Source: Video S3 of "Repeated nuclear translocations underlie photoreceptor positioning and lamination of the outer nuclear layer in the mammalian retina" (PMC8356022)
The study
The authors film photoreceptors in explanted retinae of newborn mice to ask whether their nuclei change position while the retinal layers form, and test which parts of the cytoskeleton and which motor proteins might be involved.

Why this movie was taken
It is one of several example recordings in the basic description of rod nuclei, with no drug treatment mentioned. The retina is from a postnatal day 3 Nrl.GFP+/+ mouse, in which GFP (green) is made only in post-mitotic rods. The nucleus fills most of the rod cell body, so cell body position is taken as nuclear position. The red dot is a mark added by the authors on the nucleus of one chosen rod; it is not a fluorescent signal. Live two-photon imaging, single panel, one frame every 10 min; the printed clock is hh:mm and runs from 00:00 to 14:50. Scale bar 10 µm. The long side of the frame appears to follow the apico-basal axis, probably with apical at the top, but this is not stated for this movie.

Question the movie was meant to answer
Does the marked rod nucleus change position along the apico-basal axis over time, and if so, in which direction and how steadily?

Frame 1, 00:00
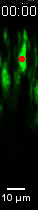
The developing rods in this postnatal day 3 retina are still sorting themselves into layers. Their GFP comes from the Nrl promoter, which switches on soon after a cell's last division, so glowing cells are committed rods. Dark spaces between them are not empty: at this age they probably hold unlabelled cells, including progenitors; in newborn mouse retinal slices, progenitor nuclei travel to the apical surface to divide (PMC6139133). From other work, newborn rods are slender, with thin processes running apically and basally from a cell body almost filled by the nucleus. Moving the nucleus therefore means moving the soma within that process. Microtubule motors or actomyosin could drive this, or crowding by neighbours could push it passively. The recording asks whether one rod's nucleus shifts, which way and how steadily.

At the start, the marked rod has an elongated soma, roughly 4 µm wide, tapering into a process toward the presumed apical side. Its nucleus sits about 15–20 µm below the upper limit of GFP signal, which probably lies near the apical surface. Neighbouring rod somata occupy other depths, many more basal, so the rods are not aligned at one level. GFP fades out basally, either because fewer rods lie that deep or because signal weakens with depth, so the fade need not mark the border of the inner retina. A single frame cannot reveal whether the nucleus is moving.

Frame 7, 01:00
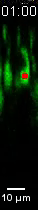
The marked rod is moving its nucleus basally through the differentiating layer: its soma ends up roughly 9 µm deeper than at 00:00. The descent is uneven. The nucleus barely advances until 00:20, drops about 6 µm by 00:40, pauses, then steps down again by 01:00. The small upward shifts are within placement error of the mark.

As the soma descends it becomes shorter and rounder, leaving a thin, curved process on its apical side. This fits a nucleus travelling within an elongated cell, with the cytoplasm behind it narrowing. The bright part of that process also shifts basally, so whether its tip stays attached apically is unclear. The adjacent rod's soma does not descend and even sits slightly more apically, which argues against drift of the whole explant. Stepwise motion could come from intermittent motor pulling or actomyosin pushing, but squeezing by unlabelled neighbours, such as progenitors moving apically, could look similar.

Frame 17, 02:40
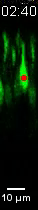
The marked rod has largely halted its descent: over 100 minutes its nucleus hovers at about the same depth, wavering by roughly 1 µm before ending about 1 µm more basal. That is close to placement error, and neighbouring apical processes also shift slightly basally, so it is not clear evidence of renewed movement. The basal translocation is therefore episodic rather than steady.

The cell still remodels during this pause. Its curved apical process, which appears to kink toward a thin strand nearer the apical side, straightens by 02:10, and the soma becomes a tapered spindle by 02:40. This favours a continuing apical connection over a retracting tip, though an overlapping neighbour's process could mimic it. Tension or cytoskeletal realignment probably straightens it, or the unlabelled cell it curved around has moved away. The adjacent rod dims and can no longer be followed confidently, probably because it leaves the focal plane, so it is no longer a reliable position reference.

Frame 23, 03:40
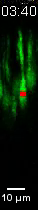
The marked rod has resumed moving its nucleus basally, ending its long pause with a second run. The nucleus holds within about 1 µm until 03:10, then descends roughly 2 µm by 03:20 and nearly 4 µm in each of the next two intervals, about 9 µm in all. An accelerating, one-directional run fits a re-engaged force, such as microtubule motors or actomyosin, though release of a crowding obstacle remains possible.

From 03:10, the rod's apical process can be traced close to the upper limit of GFP, and it thins just above the departing soma. This strengthens the view that the nucleus travels inside a cell still extended apically, although a neighbour's process may contribute to the upper segment.

A bright neighbouring soma appears at 03:00, lies more apically at 03:30 and is gone by 03:40, probably partly by crossing the focal plane. The other somata show no matching descent, arguing against tissue drift.

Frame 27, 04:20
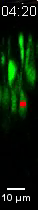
The marked rod carries its nucleus about 5–6 µm farther basally, but the second run now breaks into steps. The nucleus drops nearly 4 µm by 03:50, holds its depth until 04:10, then descends another 2 µm or so by 04:20. The rod to the other side of its apical process does not follow and sits 2–3 µm more apically after 03:50, again arguing against tissue drift. This start-stop pattern fits intermittent cytoskeletal force or intermittent resistance from packed neighbours; the movie cannot separate them.

The soma dims abruptly as it descends, probably by leaving the best focus. Above it, the process narrows to a faint, broken strand, while a bright segment persists apically. The rod may be keeping a stretched, thin apical connection, but continuity is now less certain, and that segment could belong to another cell.

A neighbouring soma brightens within 20 minutes, probably by entering the focal plane, since GFP accumulation would be slower. It then holds its depth.

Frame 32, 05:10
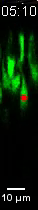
The marked rod's basal run has stopped: its nucleus wavers by 1–2 µm until 05:00, then jumps about 4–5 µm apically by 05:10, a net retreat of roughly 3–4 µm. I would not yet call this active reversal. Somata on both sides also sit 2–4 µm more apically at 05:10, while the apical ends of the processes stay at the same level, so part of the jump probably reflects local tissue shortening or a shift of the imaged slice.

An adjacent, initially more slender soma behaves differently: if it is one cell throughout, it moves about 10 µm apically over the whole interval, becoming rounder and brighter, mostly before that shared shift. Rods at this depth may therefore move in opposite directions, which fits individual motor-driven movement or cells exchanging places in a crowded layer.

The marked soma becomes a teardrop tapering apically, and by 04:50 a faint strand bridges it to the bright apical segment. This strengthens the case that this segment is its own process and still reaches apically.

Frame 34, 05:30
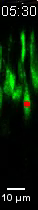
The marked rod's nucleus is still holding its position within the layer, since most of its apparent basal movement is shared with other rods. It drops about 4 µm by 05:20 and then recovers about 1 µm. Somata on both sides also move basally by about 3–6 µm in the first interval, while the apical ends of the processes stay at nearly the same level. This largely undoes the shared shift seen at 05:10, so that retreat now looks like a transient tissue stretch or change of imaged slice, not a reversal by this cell.

The brighter neighbour ends about 7 µm more basal, somewhat more than its companions. Its earlier apical excursion was therefore not sustained, although it now overlaps a dimmer soma, which makes tracking uncertain.

The marked soma remains a spindle, with a faint strand leading apically. A second dim process now runs beside that strand toward the bright apical segment, so the segment's ownership is less secure than I suggested at 05:10.

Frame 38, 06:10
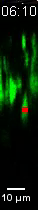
The marked rod keeps its nucleus almost stationary for half an hour, then shifts it about 3 µm basally between 06:00 and 06:10. Somata on both sides also drift roughly 2–4 µm basally over the whole interval, so much of the net change may be shared. In the final step, however, the rod on one side barely moves and the brighter one on the other side extends about 2 µm deeper. Some renewed movement by the marked cell is therefore possible, but a single small step does not establish a third run.

The soma keeps its spindle shape, with a pointed apical end consistent with a nucleus inside an elongated cell. The strand leading apically fades, leaving a gap of about 15 µm below a shortened, broken apical segment. The process has probably thinned or left the focal plane; detachment cannot be excluded, nor can the segment belonging to another rod.

A dim adjacent soma disappears by 05:40, too fast for GFP loss, so it has probably left focus.

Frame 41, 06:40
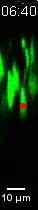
The marked rod does not extend its basal run. Its nucleus holds until 06:20, slips about 1 µm basally by 06:30, then shifts 3–4 µm apically by 06:40, for a net retreat of about 2 µm. The whole soma moves in this last step. The dim rod on one side barely shifts and the basal tip of the bright rod on the other moves by less than 1 µm, but other somata on that side also sit more apically. A local tissue or focal shift therefore probably contributes, and one step does not establish active reversal. It does weaken the case for renewed basal movement at 06:10.

By 06:40 a faint, curved strand again links the marked soma to the apical segments. Thinning or loss of focus now explains the 06:10 gap better than detachment, although a neighbour's process could overlap.

Beside it, a second soma brightens within 10 minutes, probably by entering focus, and its apical end reaches several micrometres higher by 06:40.

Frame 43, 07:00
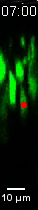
The marked rod's nucleus is oscillating rather than translocating. It moves nearly 4 µm apically by 06:50, then returns about 3 µm basally by 07:00, ending within 1 µm of its starting depth. The whole soma makes the excursion, so this is not just placement error. Nor does the tissue move as one: the dim rod on one side barely shifts in the first step, while the bright rod on the other creeps apically in both. Transient jostling or briefly unbalanced cytoskeletal forces could explain this.

The two bright neighbours, merged at 06:40, separate by 07:00. The upper soma becomes shorter and rounder as its basal end retracts about 5–6 µm, and it shifts sideways across the marked rod's apical path. Its nucleus has probably moved apically, although a change of focal plane could contribute.

The marked soma dims, and its thin apical strand now runs into this neighbour. The upper segments are fragmented, with one shifted toward the adjacent rod, so the link inferred at 06:40 is less secure.

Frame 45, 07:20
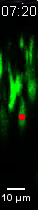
The marked rod has started moving its nucleus basally again: it drops about 4 µm by 07:10 and another 2 µm by 07:20, probably reaching its deepest point so far. In the first step the nearby somata shift only about 1 µm or less and the apical segments stay level, so most of it belongs to this cell. This resembles the earlier runs more than the jostling at 07:00, though the next frames must show whether it lasts.

In the second step, both bright neighbours also move basally, the upper one by about 7–8 µm until it meets the lower, while the rod on the other side barely moves. That upper cell's earlier apical shift was therefore not sustained. Its descent follows the marked rod's, so it is unlikely to have pushed the first step.

The marked soma keeps a pointed apical end, but its link to the apical segments cannot be traced. The lower neighbour's apical process becomes visible within 10 minutes, by extending or by entering focus.

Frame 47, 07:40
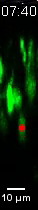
The marked rod is now clearly in a third basal run. Its nucleus descends about 3 µm in each 10-minute step, ending roughly 6 µm deeper and about 12 µm below its 07:00 depth. This supports the renewed movement suspected at 07:20. The rod on one side barely moves and the apical segments stay level, so tissue drift cannot explain most of it.

The soma advances unevenly: its apical end draws basally by 07:30, then its basal end extends farther by 07:40. A nucleus being pushed from behind could look like this, but pulling, or fading of the thin apical taper, is also possible.

The dimmer, rounder of the two adjoining neighbours also moves basally by about 7 µm, while its bright companion shifts about 2 µm and then stops. Some rods are therefore descending past stationary ones, either individually or by shared local crowding.

Two apical segments now meet as one slanted process, but nothing traceable joins it to the marked soma.

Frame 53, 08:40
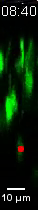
The marked rod extends its third basal run into the longest of the movie, then slows. Its nucleus descends about 3 µm per step until 08:00, then about 2 µm per step until 08:20, pauses, and slips another 1–2 µm by 08:40. That adds nearly 12 µm, or roughly 24 µm since 07:00. The rod on one side shifts slightly apically and the apical processes stay level, so this is individual movement. Sustained travel favours persistent cytoskeletal force over random jostling; the slowdown could mean weakening force or rising resistance. The soma is now deeper than the adjoining rods, dim and slender, with no traceable apical process. It is not the deepest labelled object: a faint GFP patch, probably another rod, lies more than 10 µm farther basal beside it.

The bright adjoining somata hold until 08:20, then move basally by about 5–6 µm, too late to have pushed most of the run. An apical process of the bright cell appears by 07:50, apparently carrying a bulge that shifts several micrometres apically before disappearing by 08:40. This is probably redistributed cytoplasm, or an overlapping cell crossing focus.

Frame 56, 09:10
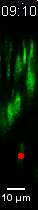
The marked rod is still moving its nucleus basally, but the third run is tapering off. The nucleus descends about 2 µm by 08:50, then only about 1.5 µm over the next 20 minutes, adding nearly 4 µm, or roughly 28 µm since 07:00. The last two steps are close to placement error. The rod on one side stays level or sits slightly more apically, so tissue drift does not explain the descent. The apical end of the dim soma draws in by about 3 µm while its basal end barely advances. This would fit the nucleus meeting resistance or nearing the basal limit of its available path, but the weak GFP makes the soma's edges uncertain.

The bright adjoining rod also shifts about 3–4 µm basally while its companion moves less, so the two begin to separate. More apically, another soma becomes clearer within 10 minutes, probably by entering focus, and looks compact by 09:10. No process traceably connects the marked soma to the apical side.

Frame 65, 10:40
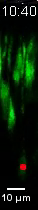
The marked rod pauses and then carries its nucleus basally again. The nucleus stays within about 1 µm of its 09:10 depth until 09:50, then descends roughly 6 µm in 50 minutes, reaching about 34 µm below its 07:00 depth. This renewed descent runs at about 7 µm per hour, against about 19 early in the third run. The 09:10 idea that it was reaching its basal limit now looks premature; force that lapsed and returned more weakly, or greater drag, fits better.

The apical limit of GFP shifts about 2 µm apically over the interval, and the bright rod nearest the apical side moves its soma about 5 µm the same way. The marked nucleus goes against that shared shift, so its descent is its own. A faint, deep GFP patch beside it, probably another rod, travels apically by about 10 µm and passes the level of the marked nucleus at about 10:10, so even the deepest rods move in opposite directions. The adjoining bright pair is rearranged by 10:00 and cannot be followed reliably.

The dim soma remains a spindle. Faint beads above it from 10:00, and a broken strand by 10:40, hint at a stretched apical process, but its continuity is unproven.

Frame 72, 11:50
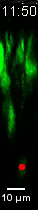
The marked rod ends its descent with one last step, and its nucleus then oscillates around one depth. It drops about 5 µm by 10:50, the deepest point so far at about 65 µm below its start, returns roughly 6 µm apically by 11:30, dips 3 µm and recovers 2 µm, finishing where it began. The dim soma shifts with these swings, though its faint edges make the mark's placement less certain. As at 07:00, this fits balanced or fluctuating forces rather than sustained transport, so this could be a pause or the end of its descent.

Other rods behave independently. The dimmer rod of the slender pair moves steadily apically by about 7 µm, while its bright companion holds its depth and lengthens slightly basally. The broad rod nearer the apical side draws in its basal end and becomes more compact. Such divergence argues against whole-tissue drift.

A thin, beaded strand persists in line with the marked soma, but stops 25–30 µm above it. It supports a stretched apical process without proving continuity.

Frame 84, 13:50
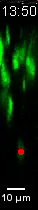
The marked rod has reversed, carrying its nucleus about 8 µm apically in its largest sustained retreat so far. After a small basal dip at 12:00, the nucleus rises to about 8 µm above its 11:50 depth by 12:50, slips back about 4 µm by 13:10, then regains it by 13:50. The dim soma travels with the mark. The apical limit of GFP also shifts about 2 µm apically, so roughly 6 µm of the retreat belongs to this cell. The rod remains tens of micrometres deeper than at the start, so the pause at 11:50 led into partial reversal rather than a settled endpoint.

The slender bright rod also moves about 6 µm apically, mostly after 13:10, so local movement may contribute to the last step. It barely shifts during the 12:30–12:50 rise, however, and a more apical soma extends basally by 13:50, arguing against whole-tissue drift as the main cause. A switch in motor balance or elastic recoil of a stretched apical process could drive the return; neither is visible directly.

A compact GFP swelling in line with the marked soma moves about 12 µm apically from 12:10. It could be cytoplasm in this rod's apical process, but may belong to another cell.

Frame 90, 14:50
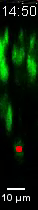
The marked rod's apical retreat slows and gives way to fluctuation, so its nucleus ends close to where it was. It rises about 3 µm by 14:10, slips back 2 µm by 14:30, then swings up and down by about 2 µm, for a net apical gain of only 1–2 µm. The dim soma moves with it. The slender bright rod instead moves about 5–6 µm basally, mostly after 14:20, so its earlier apical shift was not sustained and whole-tissue recoil is unlikely. A soma nearer the apical side draws in its basal end and becomes more compact.

The GFP swelling vanishes by 14:00, probably by leaving focus or dispersing, so it gives little support for an intact apical process.

Overall, the nucleus finishes roughly 50 µm more basal than it began, measured against the frame or against the apical limit of GFP, through runs, pauses and partial reversals. Intermittent cytoskeletal force acting against tissue resistance would fit, but this untreated recording cannot identify a motor or exclude passive crowding.

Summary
Newborn rods are slender cells whose nuclei can travel within them while the layers form. The marked rod, identified by Nrl-driven GFP, carried its nucleus basally in episodes. It descended about 9 µm by 01:00, paused until about 03:10, then ran again to reach about 25 µm below its start by 04:20. From 04:20 to 07:00 it fluctuated with almost no net gain. A third run began after 07:00, fastest at first (about 19 µm per hour), and stalled by 09:10. After a pause until 09:50, the nucleus descended another 11 µm to its deepest point, about 65 µm below its start, at 10:50. It hovered near 60 µm until about 12:00, stood about 8 µm higher by 13:50, then wavered until 14:50. Neighbouring rods often held still or moved the other way, so tissue drift cannot explain most of this. Shared shifts did contribute around 05:10–05:30, and the apical limit of GFP drifted about 6 µm basally between 01:00 and 09:10, then back. Intermittent cytoskeletal force against tissue resistance would fit, but passive displacement by unlabelled neighbours remains possible.

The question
Yes: the marked nucleus changes position, finishing about 50 µm more basal, if the authors' mark follows one cell throughout. The apical limit of GFP ends where it started, so slow drift does not account for this. Movement is predominantly basal but unsteady. The runs at 00:20–01:00, 03:10–04:20, 07:00–09:10 and 09:50–10:50 are separated by pauses and fluctuations, and 12:00–13:50 shows a sustained apical return, about 2 µm of it shared with the tissue. The nearly unchanged depth between 04:20 and 07:00, followed by about 28 µm of descent by 09:10, shows this best. The movie answers clearly on net displacement and irregularity, and partly on smaller reversals, where shared shifts, mark placement and the dim soma limit confidence. Basal direction assumes apical is at the top. One untreated rod cannot show what is typical or identify the mechanism.

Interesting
1. The nucleus passes well below the adjoining rods (from about 08:00) and is still there at the end. It is not alone: a faint GFP patch beside it lies deeper until about 10:10 while moving apically, and another recording of the study shows scattered rods deep below the dense apical band. The deep position may be part of a normal excursion, or a step toward misplacement. Depth is fairly certain; the layer and fate are not. Longer imaging with bipolar and amacrine markers, plus a cell-death reporter, would test this.

2. The soma is often spindle-shaped with an apical taper, and broken strands appear above it. A stretched apical process could guide the nucleus and help recoil it after 12:00. Continuity is uncertain because neighbours overlap and the signal is weak. Sparse membrane labelling in three dimensions, then laser cutting of the process, would show whether it persists and bears tension.

3. Neighbouring rods move independently, sometimes in opposite directions, as at 09:50–11:50. Cells may switch motor balance individually or exchange places with unlabelled progenitors. Divergent movement is moderately certain; its cause is a guess. Labelling all nuclei would reveal exchanges, and mosaic inhibition of dynein, kinesin or myosin II would test whether the force arises inside each rod.

